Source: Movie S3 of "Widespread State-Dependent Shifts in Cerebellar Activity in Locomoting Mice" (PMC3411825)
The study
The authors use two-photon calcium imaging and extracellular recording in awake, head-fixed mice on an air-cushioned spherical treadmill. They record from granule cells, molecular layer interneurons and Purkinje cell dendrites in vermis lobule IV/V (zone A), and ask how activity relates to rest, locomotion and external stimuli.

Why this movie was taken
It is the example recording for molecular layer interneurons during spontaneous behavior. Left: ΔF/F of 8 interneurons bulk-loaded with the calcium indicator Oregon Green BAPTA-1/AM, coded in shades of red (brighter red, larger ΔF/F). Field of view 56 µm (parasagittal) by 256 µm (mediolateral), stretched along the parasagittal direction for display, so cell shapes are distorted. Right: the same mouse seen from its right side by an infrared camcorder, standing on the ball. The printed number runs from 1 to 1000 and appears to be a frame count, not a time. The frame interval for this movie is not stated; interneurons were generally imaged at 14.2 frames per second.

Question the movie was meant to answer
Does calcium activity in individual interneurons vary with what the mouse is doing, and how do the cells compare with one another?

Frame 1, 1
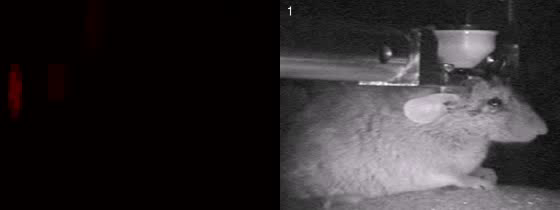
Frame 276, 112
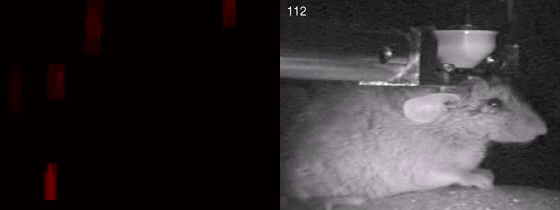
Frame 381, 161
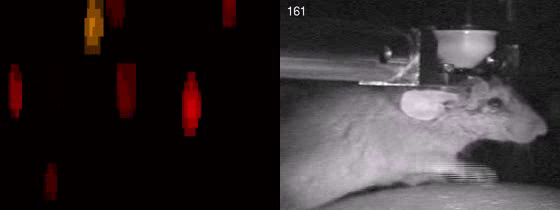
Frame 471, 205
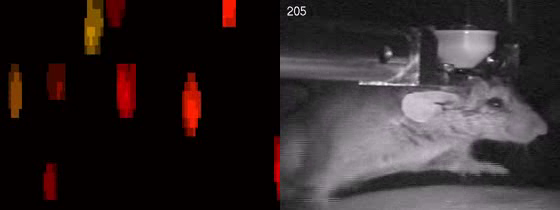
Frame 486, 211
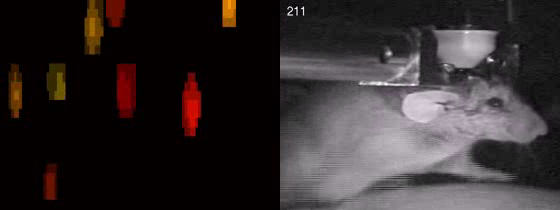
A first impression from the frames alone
The set of cells visible at rest changes after the walking bouts. In the sampled stills before the first bout (1 to 129), this central cell is dark while the weak resting signals lie mostly in the upper cell, the far-edge cell and their neighbours, plus one border cell. In nearly every still after the second bout (603 to 958, and again at 1000), it is visible above the floor, usually as the most prominent cell, while the upper and far-edge cells are mostly dark; 986 is an exception. The notes describe a return to the floor and do not compare the early and late floors. Individual stills are noisy, but repeated appearance on one side of the bouts and absence on the other is hard to get from single-sample noise. Walking may leave a lasting change in tonic firing, through excitability, altered inhibition or parallel-fiber plasticity. Alternatives are a drifting ΔF/F baseline, slow focus or tilt drift across the field, or the different paw posture late in the movie.

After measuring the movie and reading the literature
Resting interneuron pattern differs before and after walking
In one roughly 70-second recording from one mouse, three of nine displayed cerebellar cells look less active at rest after two walking bouts than before and four look more active, but the movie cannot tell changed firing from a slow baseline or focus shift.

The tests that would identify the cause cannot be run here: the movie holds only thresholded cell masks from one mouse, with one before/after pair and no recording without walking. What follows is a measured difference with an open cause.

Cerebellar molecular layer interneurons brighten together when a mouse walks. The first reader noticed that the cells visible at rest differ before and after two walking bouts. Measured over all decoded rest frames, this holds: 3 of 9 cells fall, 4 of 9 rise and 2 do not change. The central cell is above the display floor in 16% of samples before and 84% after; the upper cell goes from 97% to 45%. Overall video motion is matched. The central cell's change is about 17% of its walking signal.

Is that more than ordinary wandering? Partly. In 77 pairs of windows inside the late rest, with no walking between them, the central cell never changed by more than about 4%, and the pattern as a whole changed less than across the bouts. But within the first rest, before any walking in the movie, the pattern changed nearly as much, almost entirely because the far-edge cell faded. The central cell is also nearly back near the end.

The display limits the biology. Values below zero are black, so dark may mean slightly below an arbitrary line. The paper describes a rolling low-percentile baseline, and the displayed traces do not behave that way. A slow baseline, focus or tilt shift could make some cells fade and others appear. Opposite brightness changes from z-motion are documented in running mice, though for much smaller structures.

I had thought the change was ordered along the mediolateral axis, which would favour tilt. The correlation is high (0.87, nine cells), but a shift test reaches it in 25% of cases, it is absent in the mid-rest and in walking amplitudes, and the early trend depends on one cell. It is only suggestive. Late signals also follow small body movements, which leaves room for real activity.

I put slow field or baseline shift at about 40%, ordinary changes in resting activity at 35%, and a lasting effect of walking at 15%. The first reader's causal reading is therefore neither supported nor excluded.

The paper's interneuron figure shows a different field, averages all cells and sets imaged rest to zero, so it cannot show or refute this. I found no report of it in the passages and searches examined. Raw fluorescence with a structural channel, repeated with and without walking, would decide.

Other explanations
1. Spontaneous or state/posture-linked change in resting activity, independent of walking, about 35%. For: late signals track small movements; resting pattern changes before walking (RMS 0.142); forepaw posture differs. Against: inside late rest posture distance barely predicts the central cell (r 0.12), and 77 no-walking pairs inside late rest stay smaller.
2. Lasting after-effect of walking, about 15%. For: the central cell steps up only after bout 1 (16% above floor early, 100% mid, 84% late), about four times its largest no-walking change inside late rest. Against: 1 mouse, 1 before/after pair, no no-walking recording; comparable pattern change within early rest; the central level is nearly back by 2080-2145.
3. Slow calcium decay alone, about 7%: likely contributes to mid-rest, but central falls to about 26-33 by frames 1330-1390 and climbs to about 70 near 1500-1560, and decay cannot make three cells fall.
4. Published rolling filter alone, about 3%: simulated unchanged rest gives 0.019-0.024 early, 0.025-0.044 late, same sign only.
Sampling noise: not enough for the three main cells.

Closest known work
Nearest: PMC3411825 (source, opened). Same recording type; reports interneurons rising in walking. Left as new: opposite changes of individual resting levels across bouts, cause unknown.
PMC7318612 (opened): z-motion in running mice; two cortical boutons change brightness in opposite directions with running. Same: opposite apparent changes. Differs: structures under 1 µm, during running, z measured; it says larger cell bodies are less affected.
PMC7220378 (opened): many interneurons flat and low at rest, high in locomotion. No cell-by-cell before/after rest comparison in passages read.
PMC9811470 (opened): subsets of vermal interneurons tuned to slope; freely moving; no lasting change after walking in passages read.
Not opened, listing only: PMC7459332, PMC9771357, interneuron changes with learning.

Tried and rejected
My own mediolateral gradient: downgraded to suggestive (25% of shifted series reach it, absent in mid-rest and in walking amplitude). Drift already following that axis before walking: withdrawn, carried by 1 of 9 cells. Sampling noise: rejected for central, upper and far-edge cells. Unequal movement: matched. Pure decay and pure filter effect: do not fit. Uniform bleaching: cannot raise some cells while others fall (inference). Censored estimates agree for the main cells (central -35 to 36, upper 36 to 2, far-edge 37 to 0) but are model-dependent. Not possible: raw fluorescence, neuropil, focus.

